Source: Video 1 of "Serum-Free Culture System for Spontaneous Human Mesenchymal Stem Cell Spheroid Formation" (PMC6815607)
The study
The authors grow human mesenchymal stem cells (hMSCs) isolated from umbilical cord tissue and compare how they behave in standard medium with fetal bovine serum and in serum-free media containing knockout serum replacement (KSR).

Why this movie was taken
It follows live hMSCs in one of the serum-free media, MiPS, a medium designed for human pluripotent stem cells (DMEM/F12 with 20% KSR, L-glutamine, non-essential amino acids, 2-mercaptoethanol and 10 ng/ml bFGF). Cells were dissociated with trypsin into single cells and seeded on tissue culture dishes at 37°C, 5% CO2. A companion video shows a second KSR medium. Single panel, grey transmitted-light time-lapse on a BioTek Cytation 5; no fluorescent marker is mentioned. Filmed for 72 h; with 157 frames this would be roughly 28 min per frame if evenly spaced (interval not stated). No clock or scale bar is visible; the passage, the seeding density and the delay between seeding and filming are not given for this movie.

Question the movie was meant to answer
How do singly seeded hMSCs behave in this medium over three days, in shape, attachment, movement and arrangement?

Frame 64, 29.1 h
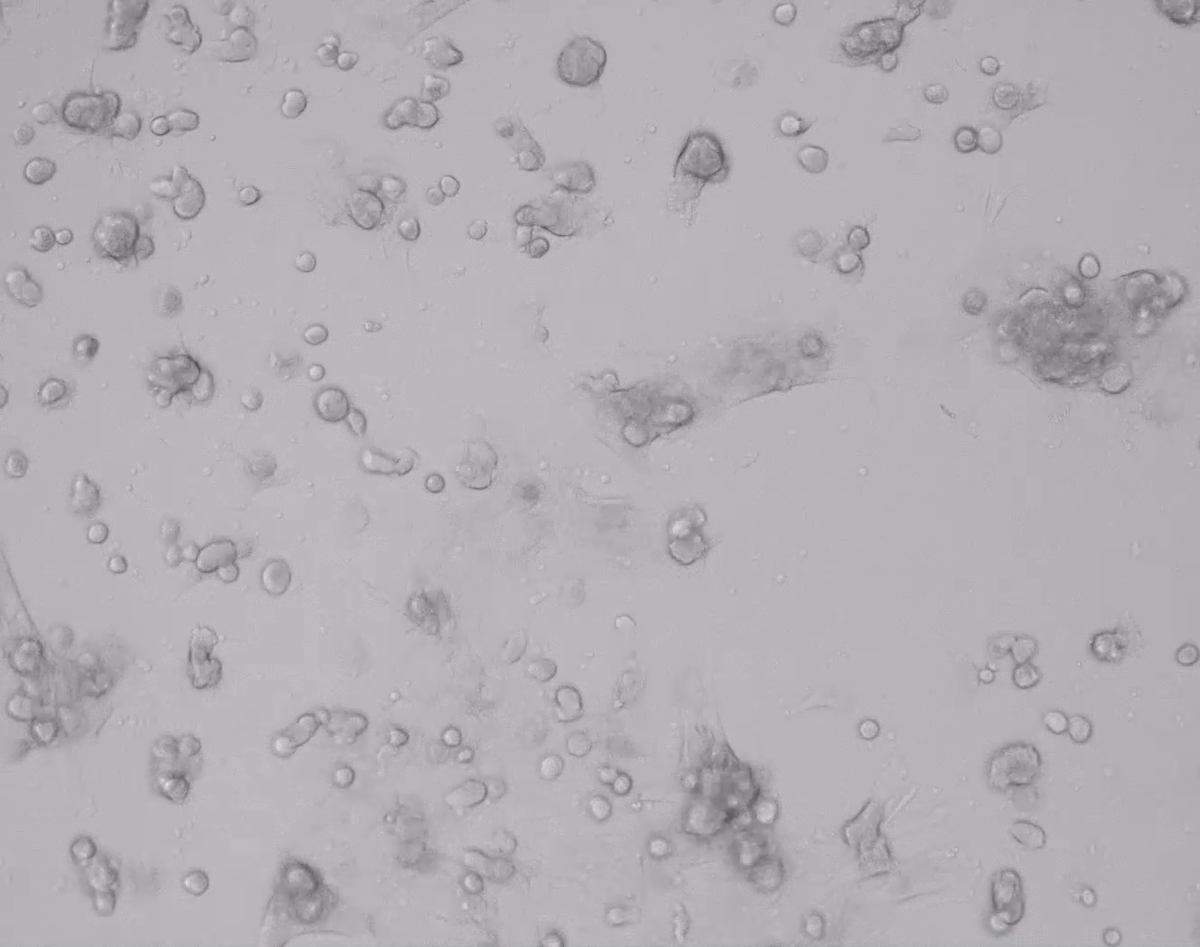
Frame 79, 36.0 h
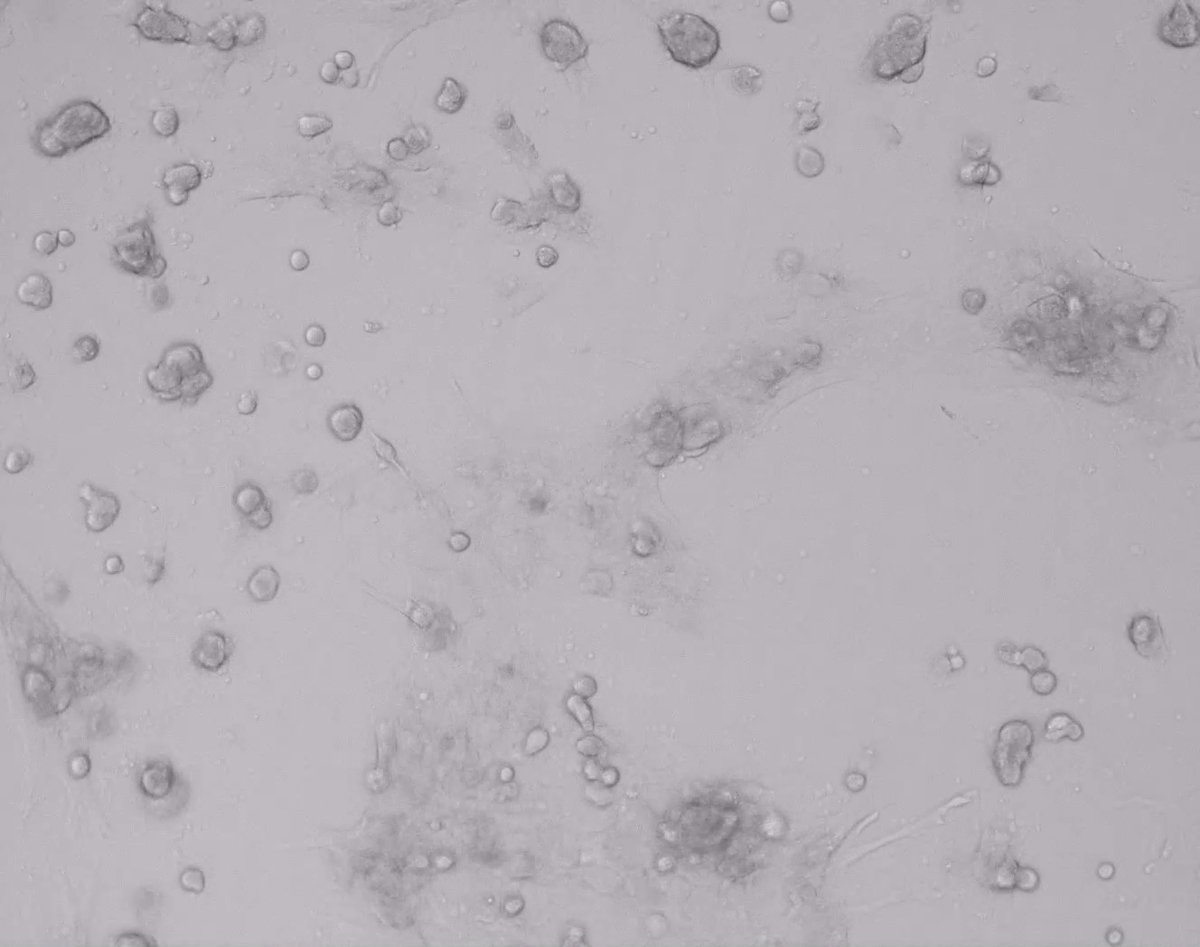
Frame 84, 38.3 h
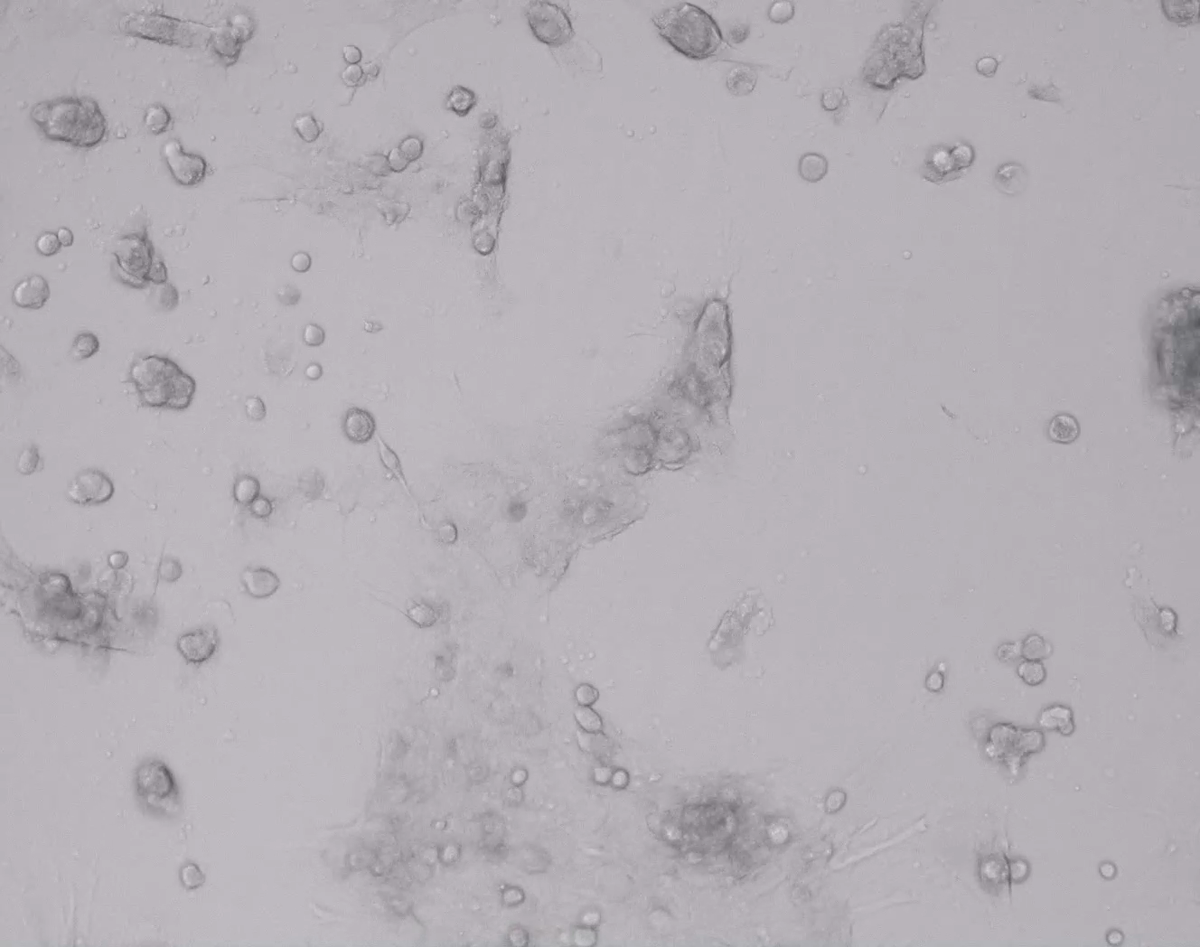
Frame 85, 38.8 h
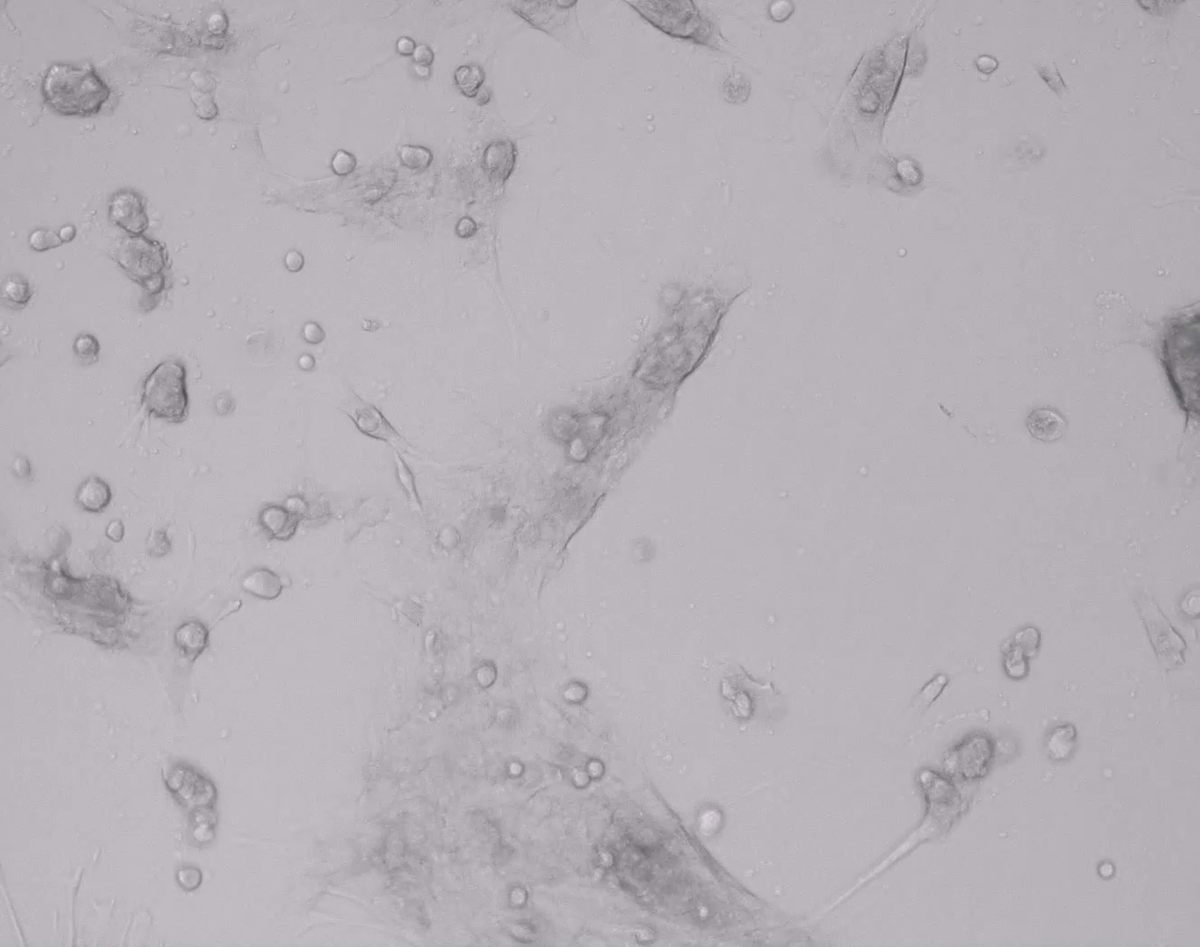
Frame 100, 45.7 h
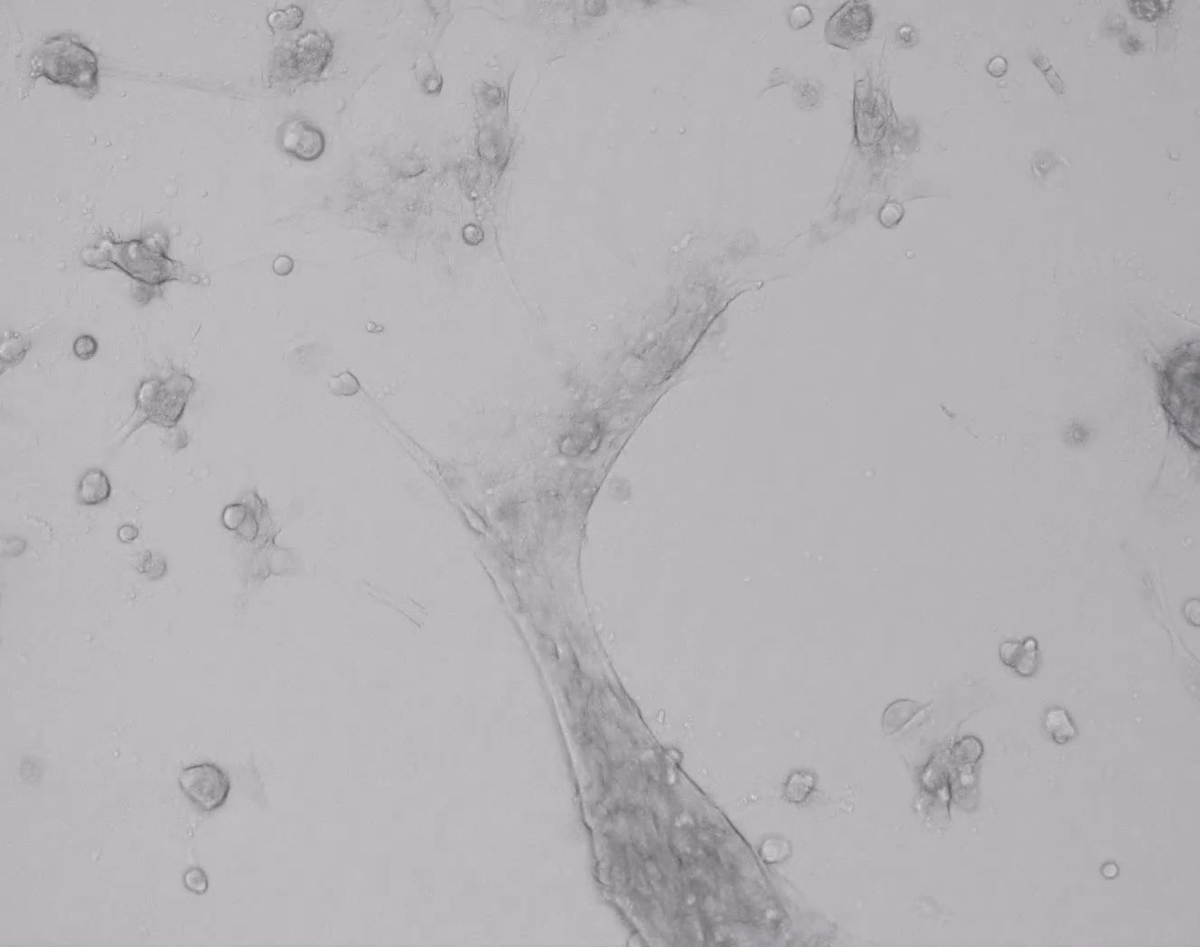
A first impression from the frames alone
An early bare zone appears to set the path of the later cord, like a dewetting hole. Seen: from about 26-29 h a largely cell-free area is bordered by the bridge, the central cells and the lower aggregate. The strip at 38.8 h and the cord at 45-57 h lie along much the same concave border, and few cells enter the bare area for the rest of the movie. Known: cohesive tissues on weakly adhesive surfaces can retract from holes in a way compared with liquid dewetting. Inference: the network's geometry may be inherited from a hole opened when the right-hand sheet recoiled at 22-23 h, rather than built by guided migration. A surface altered by the departing sheet could also keep cells out.

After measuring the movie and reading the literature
Tissue strand beside a bare patch narrows abruptly
In stem cells clumping on plastic, a bare patch opens by about 26 hours and lies beside the single later tissue strand, but most of the strand's outline appeared in sudden changes at about 38 and 45 hours, so the early patch was not shown to set its path.

Two things first. The test that would decide the claim, imposing holes and seeing whether cords follow them, cannot be run here. The tests that can be run mostly go against it, on one hole and one cord.

The bare area is real. Its window goes from 0.38 to 0.62 bare at frames 48-50, as the right-hand sheet recoils, and reaches 0.99 by frame 88; the stage is steady. From frame 85 the cord's concave edge borders it.

The step from there to 'the early hole set the path' is not shown. The early margin lies 39-41 px from the later cord edge at frames 58-64, 55 px at frame 79, and 18 px at frame 85. Random placements do as well in 6-12% of trials for frames 58, 64 and 79. The upper border is a bridge that parts at frames 83-84. Only the lower margin, at the strictest threshold, agrees early.

The outline changes in steps. Four of 77 intervals stand out: 83-84, 84-85, 97-98 and 129-130. At 97-98 the far edge of the lower cord moves 126 px and the hole-side edge 46 px, with the far edge moving more in 9 of 10 rows. Most small cells stay in place (20 of 25 matched), so this step is local. The last step removes the cord from view within one interval; few objects could be matched, but none of the six moved. The step at 84-85 is different: only 6 of 25 objects match, across the field. A disturbance or missing time may have contributed, so that step cannot count as tissue recoil alone.

I read the cord as residual tissue narrowed by abrupt release (65%); 70-83% of its footprint was already tissue. Tension and weak adhesion are inferred, not measured. Whether a changed surface keeps cells out is untested, and some cells do enter.

In L-KSR a central gap closes and no cord follows a hole (0 of 1).

The source paper reports loose attachment, migration and coalescence; none of its five figures or two supplementary PDFs shows holes or cords. The nearest paper opened, PMC10008632, describes hole, retraction, tear-off and rounding in smooth muscle sheets; PMC7081039 describes MSC nets retracting into spheroids in another serum-free medium. What is left as new is narrow: one cord, in KSR medium, that narrowed mainly from the side away from an existing gap.

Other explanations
(a) Early hole templates the path: about 20%. For: middle and lower margin close at T=4 from f64. Against: null p 0.06-0.12, offset grows to f79, upper limb replaced, 0 of 1 other movie. The deciding test (imposed holes) cannot be run.
(b) One of many merging gaps, so any cord must border bare space: compatible with the best explanation. Bare fraction right/left 0.37/0.17 at f50, 0.71/0.39 at f86, 0.66/0.65 at f110.
(c) Plate disturbance, medium flow or missing time at f84-85: about 50% as a contributor to that step (6 of 25 matched, correlation 0.48). Not a full account: the bridge parted at f83-84 and the f97-98 step is local.
(d) Guided migration builds the cord: under 10% for the cord. Against: stepwise collective change. Single cells do move into clumps elsewhere; no tracking was done.
(e) Surface altered by the departed sheet keeps cells out: cannot tell. No equal-age bare control; cells and the aggregate do enter.
(f) Low seeding at right: unlikely; bare fraction 0.06 left, 0.07 right at f20.

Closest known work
Nearest: PMC10008632 (opened in passages). Smooth muscle sheets: contractility opens a hole, the sheet retracts, aggregate tears off and rounds up; modelled as brittle fracture then active dewetting. Same order of visible events; differs in cell type, fibronectin-coated glass and continuous sheet.
PMC7081039 (opened in passages): MSCs in serum-free TeSR-E8 on ordinary dishes form a net-like structure, retract and become spheroids that detach, recorded live. Nearest system; holes not analysed in the passages read.
PMC3363038 (opened in passages): vascular mesenchymal labyrinths and periodic holes, reaction-diffusion explanation, 10-14 days.
PMC11378474 (opened in passages): review of epithelial active de-wetting.
Douezan and Brochard-Wyart 2012, dewetting of cellular monolayers: seen only as a citation; not opened.
Left as new: only that one such cord, in KSR medium, narrowed mainly from the side away from an existing gap.

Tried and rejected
Raw texture threshold replaced by size-filtered masks. Full-height mapping included cells stuck to the lower edge, so redone on the clean upper part at four thresholds. Object counts as an exclusion test rejected: control window not bare. Strip angle at f72-83 rejected: fragmentary. Nearest-neighbour displacement of small objects was too sensitive to objects lost with the tissue (17 of 26 unmatched at f129-130), so template matching was added. Hole-growth fit rejected: steps lie within one interval. My first report treated f83-85 as one tissue tear; the field-wide loss of matches at f84-85 does not allow that. Searches 21, 23-28 and 34 gave little of direct use.

